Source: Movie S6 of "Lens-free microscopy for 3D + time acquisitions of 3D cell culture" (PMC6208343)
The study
The authors built a lens-free holographic microscope that works inside an incubator, and use it to follow large volumes of 3D culture of RWPE-1 cells (immortalised, non-neoplastic human prostate epithelial cells) over days.

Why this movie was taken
It is the full-field view of their second experiment. Cells were seeded on the surface of a Matrigel drop with 10 µm beads mixed into it, the beads serving to report matrix movement. Imaging is label-free, so cells and beads both appear as bright objects. Colour codes depth along each view's projection axis, from blue (highest in the xy view) to red (deepest); it is not a marker. Panels are average intensity projections of the reconstructed volume (2.67 × 2.67 × 0.78 mm): xy (large), yz (right), xz (bottom). Objects look stretched along z because axial resolution is poor. Printed clock HH:MM, 00:00 to 205:00, about 1 h per frame; whether zero is cell seeding is not stated. Scale bar 350 µm.

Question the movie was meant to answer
How do the cells' arrangement and the surrounding matrix change, if at all, over about eight days?

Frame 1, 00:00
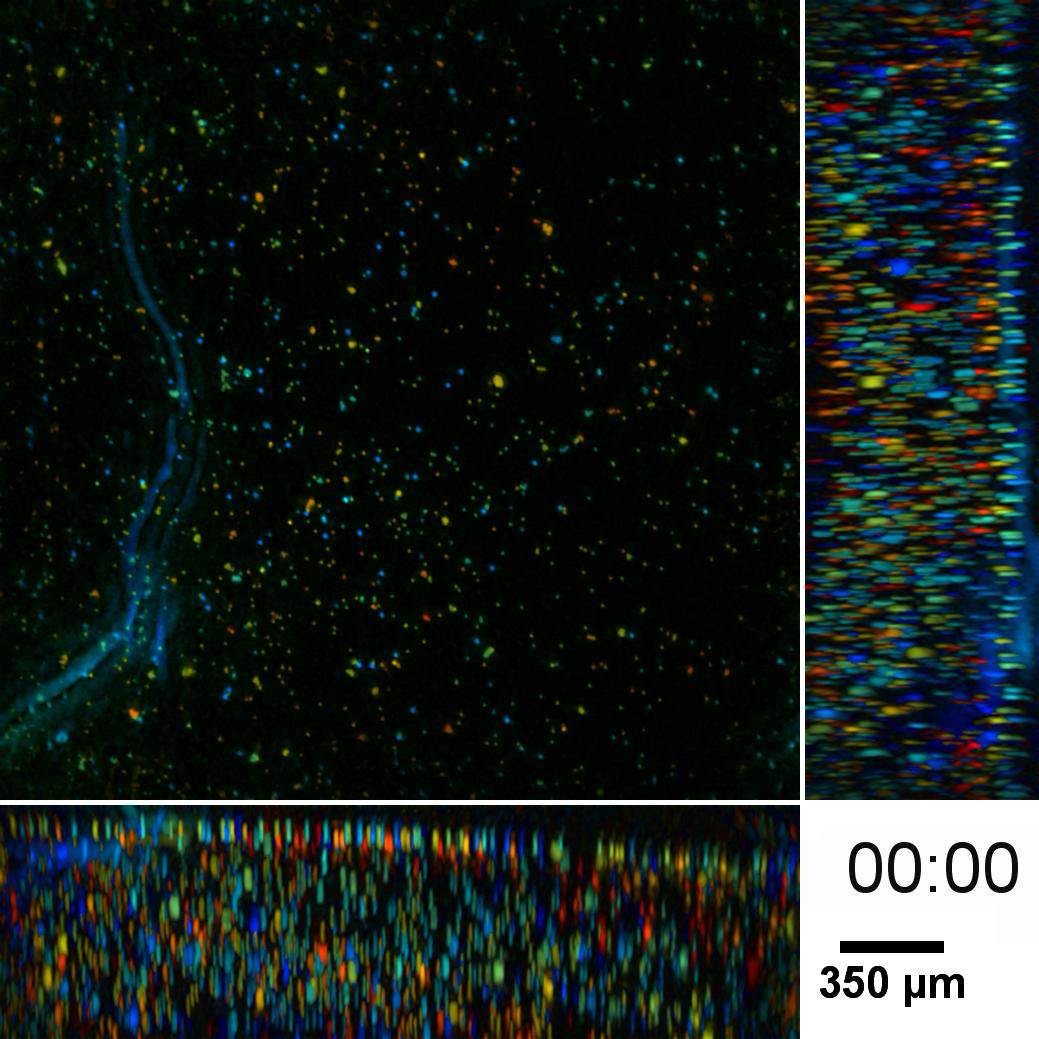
RWPE-1 cells are prostate epithelial cells resting on a drop of Matrigel, a soft gel rich in laminin and collagen IV that stands in for basement membrane. Such cells grip laminin through integrins and pull on it with actomyosin. In other work on Matrigel they migrate, divide and gather into acini or branched cords, helped by E-cadherin contacts. The gel is compliant, so traction can strain it over long distances and let cells sense one another mechanically. The beads cannot crawl, so coordinated bead movement would report gel deformation or flow, although drift or gel settling could also shift them. The experiment asks whether cell organisation and matrix movement go together over eight days.

For now the culture is dispersed. Small separate objects are scattered across the field, with no cords or large aggregates linking them. The side views show a thin, nearly continuous row of objects near the top, probably cells settled on the gel surface, above a deep population that is probably mostly beads; without labels, single objects cannot be assigned securely. A few larger objects may be small cell clumps or bead clusters. The long curved band near the top of the volume is probably a crease or edge in the gel, already present before any cell-driven remodelling can be judged.

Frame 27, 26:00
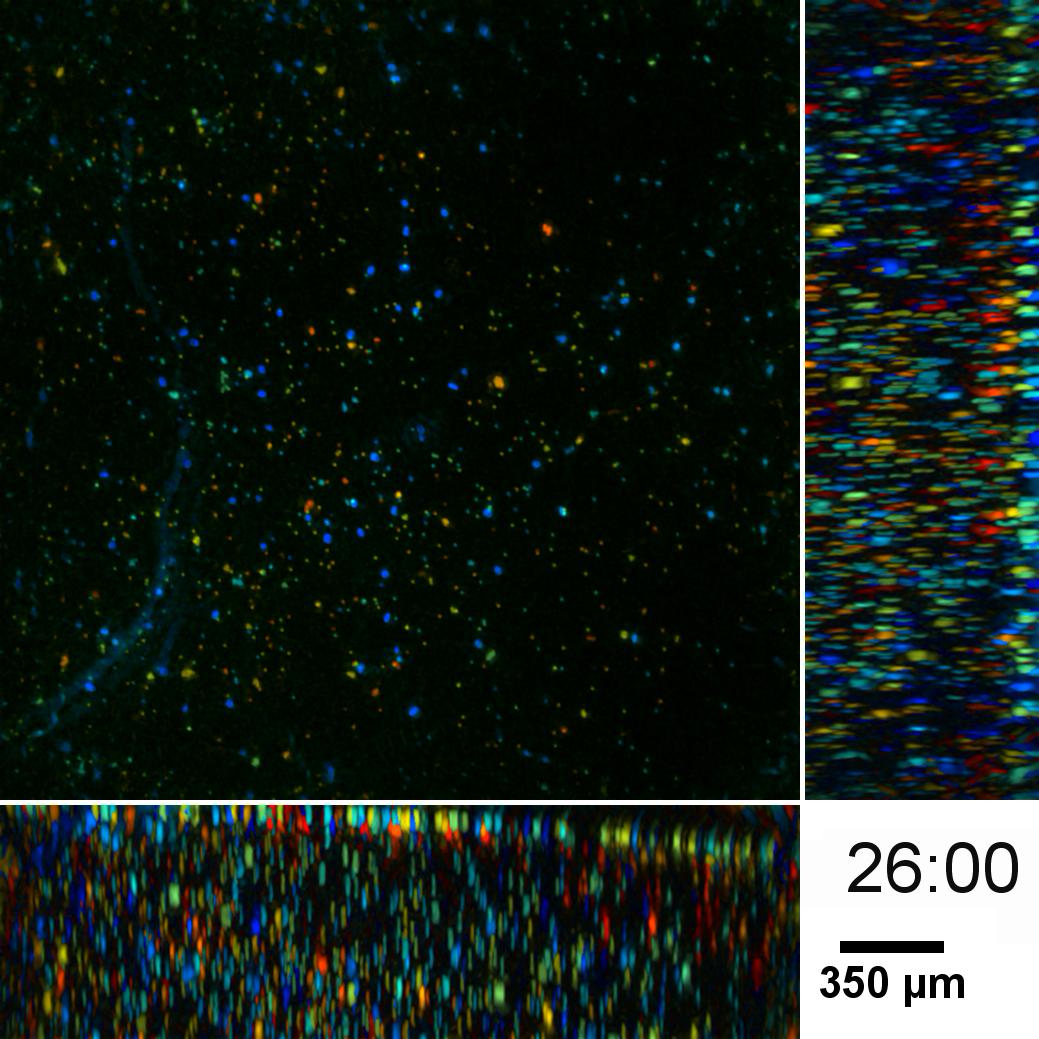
The gel appears to change mainly in depth, while the cells have not yet organised across the field. The surface layer rises by roughly 60 µm where it can be followed, peaks around 15–20:00 after reaching the top of the imaged volume, and has begun to settle back by 26:00. Deep objects shift down instead, by about 100 µm in the lowest part, while those at mid-depth barely move, and sideways movement is little. Vertical spreading of this kind fits Matrigel swelling as it takes up medium, provided the depth reference moved with the gel. A change in optical depth scaling could mimic it, whereas simple sinking or uniform drift would not. The curved crease fades and its sharp bend smooths out, as expected if the gel is relaxing, though part may have left the volume.

At the surface, many objects are now larger and more distinct. They are probably RWPE-1 cells growing, dividing or joining into small clumps, with refocusing a possible contributor. They remain separate, without cords. Any traction they exert has not yet drawn the matrix sideways on a large scale.

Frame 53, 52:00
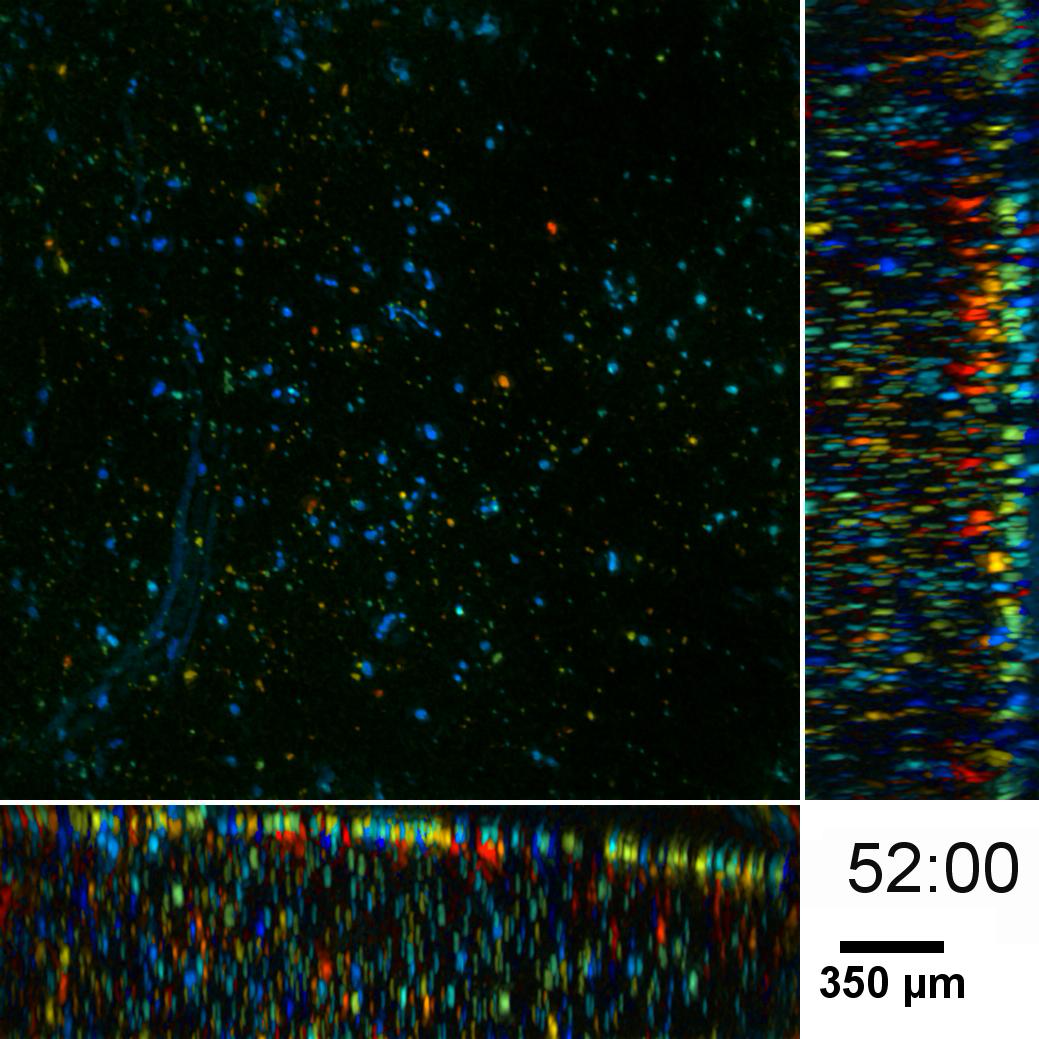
The surface cells are starting to assemble, while the gel beneath sinks without gathering sideways. From about 39:00, some objects just under the medium lengthen or line up in short chains, and by 52:00 several small groups occupy the middle of the field. One chain in the right half draws into a shorter, compact body between 43:00 and 52:00. These are probably RWPE-1 cells crawling together and holding on through E-cadherin, with actomyosin shortening the group. Division may add members. The groups remain separate, with no network.

The surface now descends gradually by tens of micrometres, most on the right flank, reversing its earlier rise, so swelling did not continue. Recognisable deep objects generally sink less, suggesting the upper gel is thinning. Settling, matrix digestion or cell pulling could contribute. Deep objects also shift slightly rightward together, while the crease moves farther and straightens. Nothing converges on the new groups, so any traction remains local or too weak to resolve.

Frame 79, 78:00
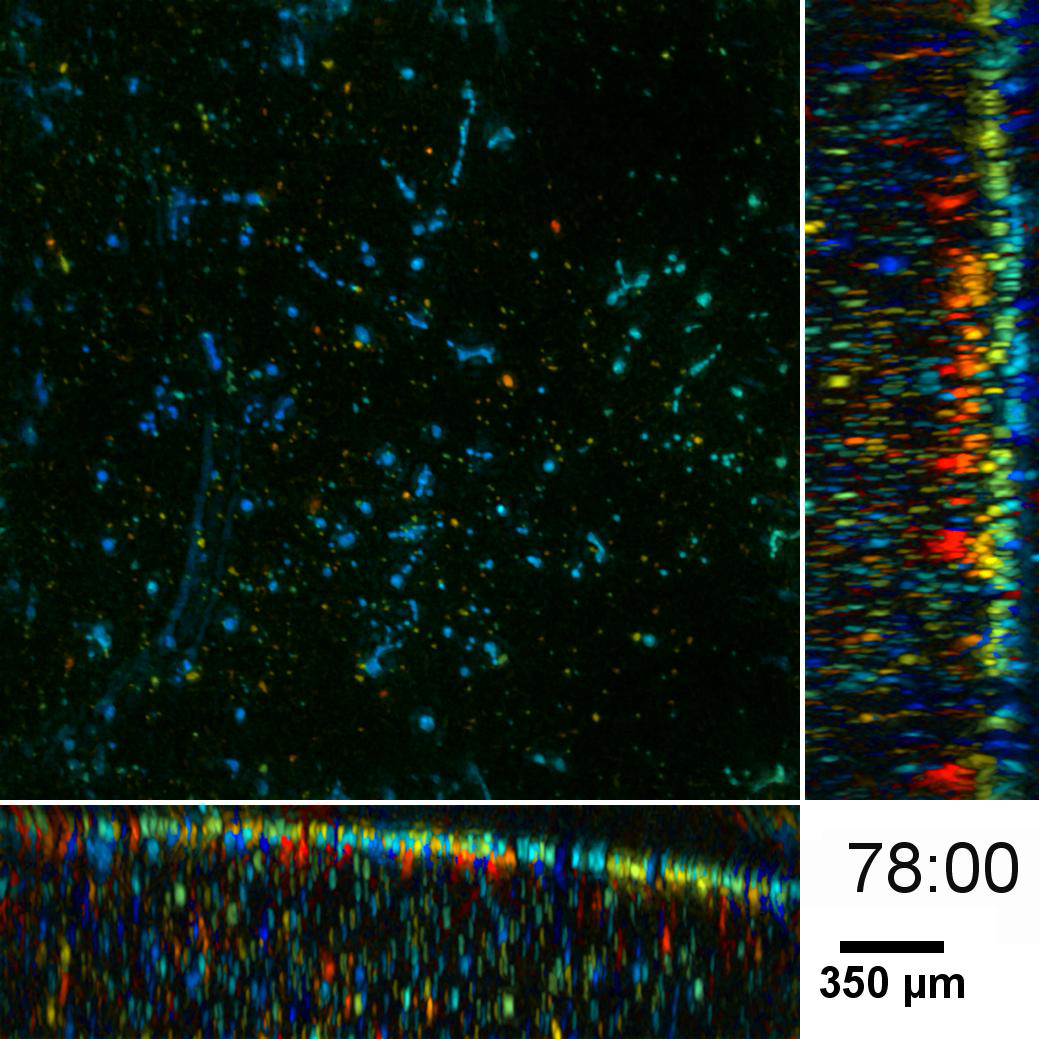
The surface cells are now building cords, and these assemblies keep remodelling. A thin chain about 300 µm long appears near the top of the field by 69:00 and persists. On the right flank, scattered objects line up, merge into a compact body by 74:00, then look branched at 78:00. The group reported as compacted at 52:00 is stretched out again at 56:00 and short by 61:00, so that compaction was reversible. Such cycles suggest crawling cells pulling against E-cadherin contacts and laminin adhesions, with actomyosin shortening the chain when traction at its ends weakens. Many objects stay round and isolated, and no network spans the culture.

The surface sinks roughly 30–50 µm more, slightly more on the right, while the deepest recognisable objects move about 10 µm or less, so thinning is concentrated in the upper gel. The crease's upper end and some surface objects shift rightward, roughly downslope, and deep probable beads creep the same way by about 10 µm. This fits settling or softening better than contraction toward groups, though digestion or local pulling may contribute.

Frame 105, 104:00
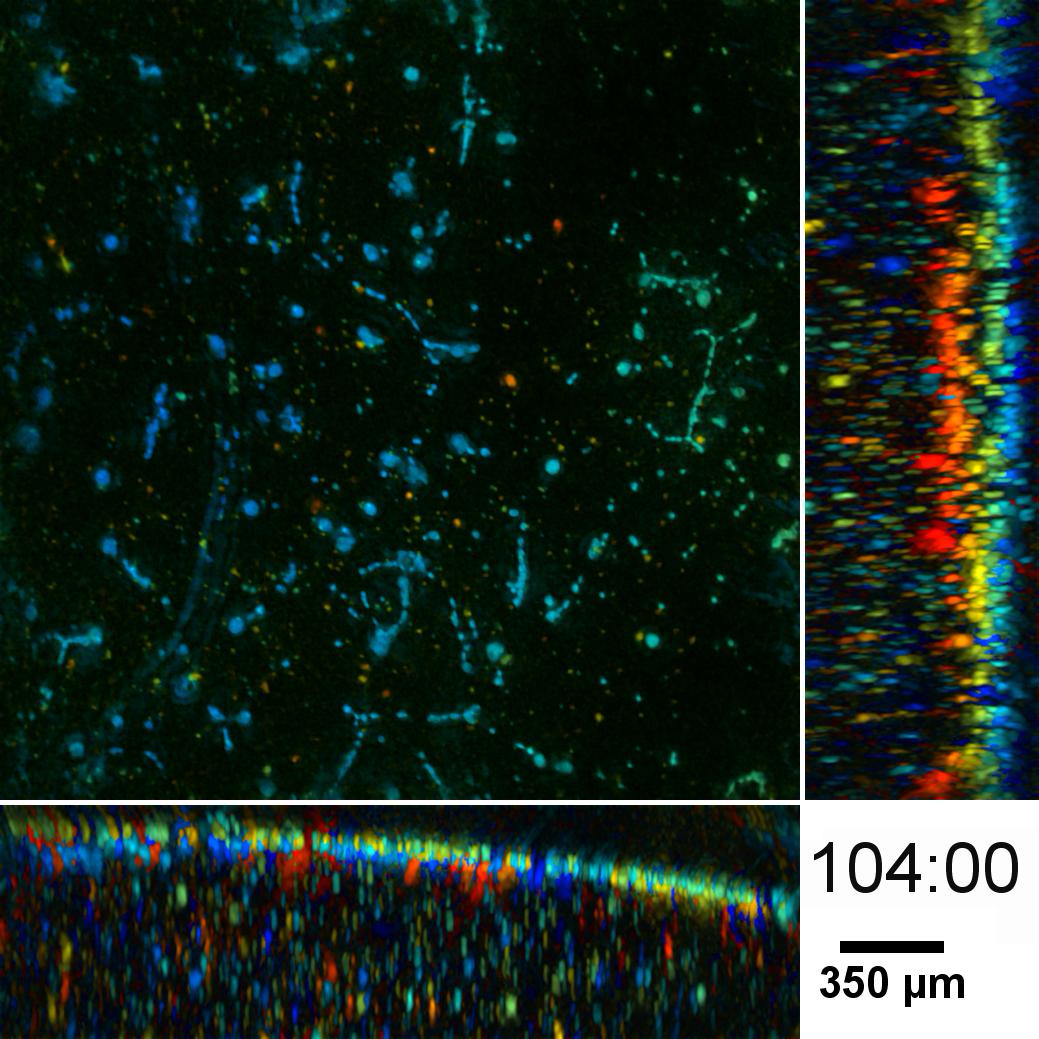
The surface cells now build cords in many places at once, and separate pieces can join quickly. On the right flank, short clusters shift shape until about 95:00, then by 100:00 form one thin, kinked cord roughly 700 µm long. By 104:00 its lower end has lost one arm and carries a short one on the other side, so its links are still being exchanged. The central chain lengthens by 87:00, breaks up around 95:00 and re-forms, and new cords appear along the lower edge. Joining this fast probably reflects migration and re-engagement of cell contacts more than division, perhaps guided by strained matrix between clusters. Many round bodies still remain apart.

The surface sinks another 25–40 µm at a similar rate across its width, while recognisable deep objects hold their depth, so the upper gel keeps thinning. The crease and some surface bodies creep rightward again, but an object just beneath the new cord barely moves. Any pulling therefore stays shallow or below resolution, and settling or digestion remains likely.

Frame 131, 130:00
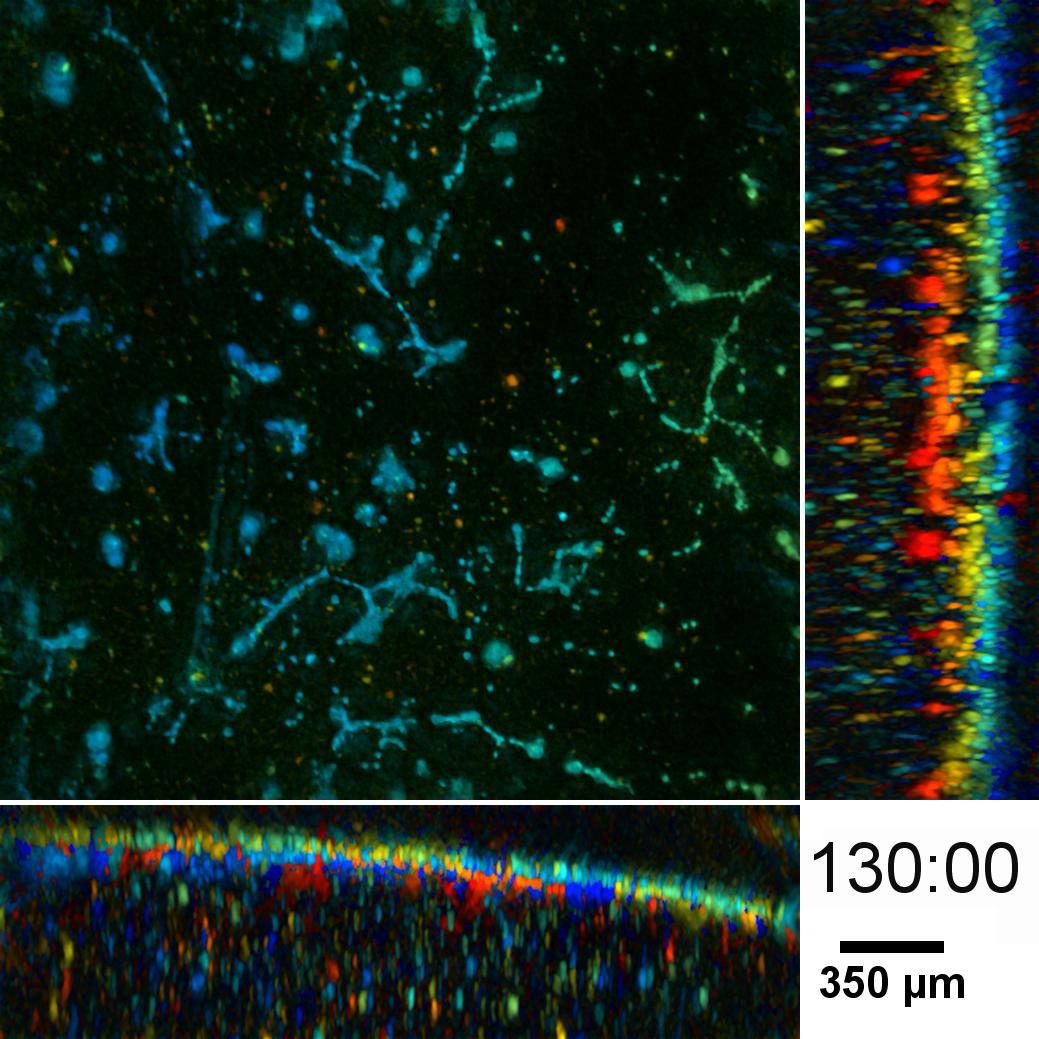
The surface cells are joining their cords end to end into branched assemblies, and the first convergent movement of surface bodies begins as the interval closes. On the right flank, the cord fragments by about 113:00, re-forms with a longer lower arm by 117:00, and reaches the body above it by 126:00. By 130:00 it gains a left branch, but its lower arm has split off. Below the centre, an arm seen from 108:00 joins its neighbours into a thick, branched cord over 700 µm across. At upper left, a short cord present from about 111:00 lengthens quickly after 122:00. Single-file chains tend to precede thicker cords, suggesting cells crawl into place, then consolidate their contacts. Many round bodies stay put, and no network spans the field.

The surface sinks only 20–30 µm, while deep objects hold still and a probable bead beside the right-hand junction barely moves. From about 128:00, however, cells crowd into a cluster at the crease's lower end. Within two hours the nearby cord tip moves about 75 µm toward it, and two round bodies on opposite sides, still until then, each approach by about 50 µm. So sudden and shared an approach probably means the cluster is contracting and pulling the shallow gel, though crawling could contribute.

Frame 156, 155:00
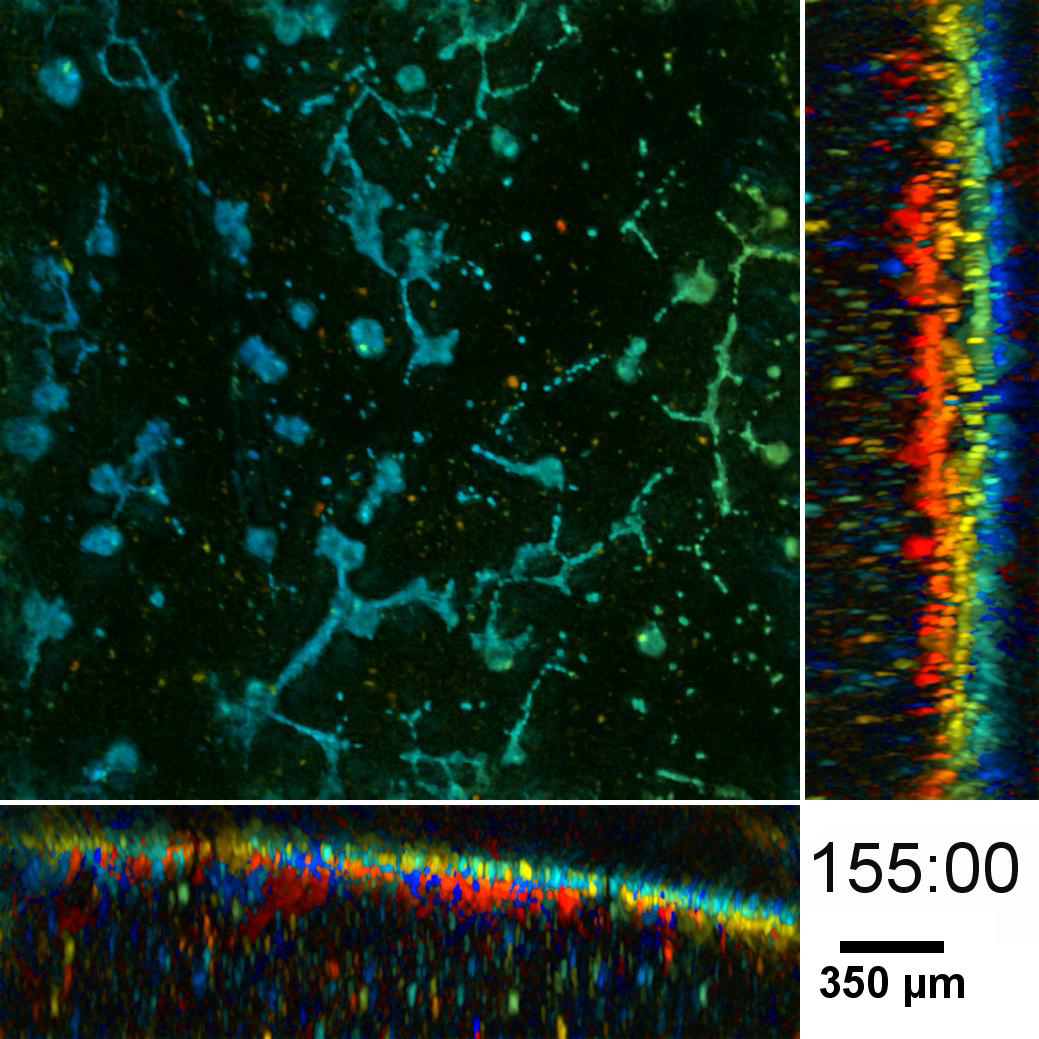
The cluster at the crease's lower end now appears to pull the surface around it inward, while cords elsewhere keep joining. Between 128 and 134:00 the lower-central cord's tip travels about 180 µm and meets the cluster. A round body above is carried about 90 µm toward it, and one on the opposite side about 100 µm and more later. Bodies farther left stay put, and a small object between shifts about 30 µm, then partly returns. The cluster also appears to extend tens of micrometres deeper. Deep probable beads just above the cord move only about 7 µm toward it. The strain therefore looks mostly shallow and local, as contraction of an actomyosin-rich aggregate gripping laminin would give; the authors' own clip of this site is captioned as matrix deformation by traction. The crease then nearly disappears, perhaps pulled flat.

On the right flank, the split-off piece reconnects around 138–142:00, and the cord meets a branched assembly above it by 151:00. The lower-central cord recruits a compact body and thickens, and the longest structures reach about 1 mm. A chain almost bridges this system to the right-hand cord at 151:00, but is gone by 155:00, so thin links still fail. The surface sinks roughly another 20 µm, continuing a gradual slowing.

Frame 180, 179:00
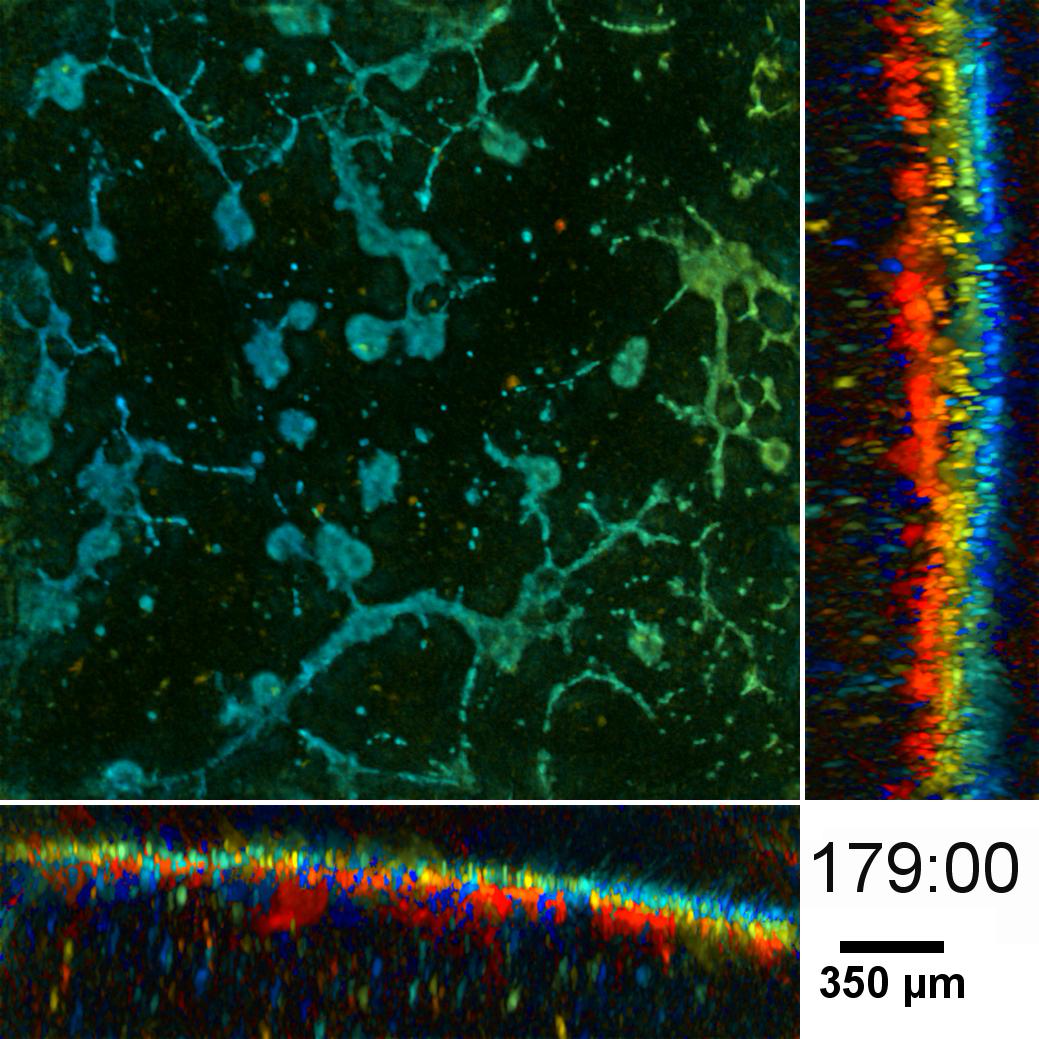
The surface cells are now fusing separate cords into a few large, thicker assemblies. The lower-central cord meets its right-hand neighbour around 159–167:00, then broadens over the junction and takes in the body below it, making a system almost 2 mm long. Round bodies are being incorporated too: the one near the centre barely moves as the neighbouring cord reaches it around 171–175:00, and upper-left bodies join a cord by 179:00. Round clumps therefore need not be a fixed end state. On the right flank, a compact body merges into the cord junction, and from about 171:00 thin chains close into loops, making a web. Thickening probably reflects recruitment, contact consolidation and division. Weak links still fail: a chain almost bridging the right-hand and central systems at 159–163:00 is lost. No network spans the field.

The surface sinks about 15–30 µm while deep objects largely keep their depth. Sideways, the matrix no longer moves as one: the few probable beads that can be followed below and left of the lower-central cord shift about 12 µm rightward, along it toward its new junction, against about 4 µm in the upper part of the field. This uneven movement fits modest pulling by the enlarged cord system, although shear of the settling gel could also produce it.

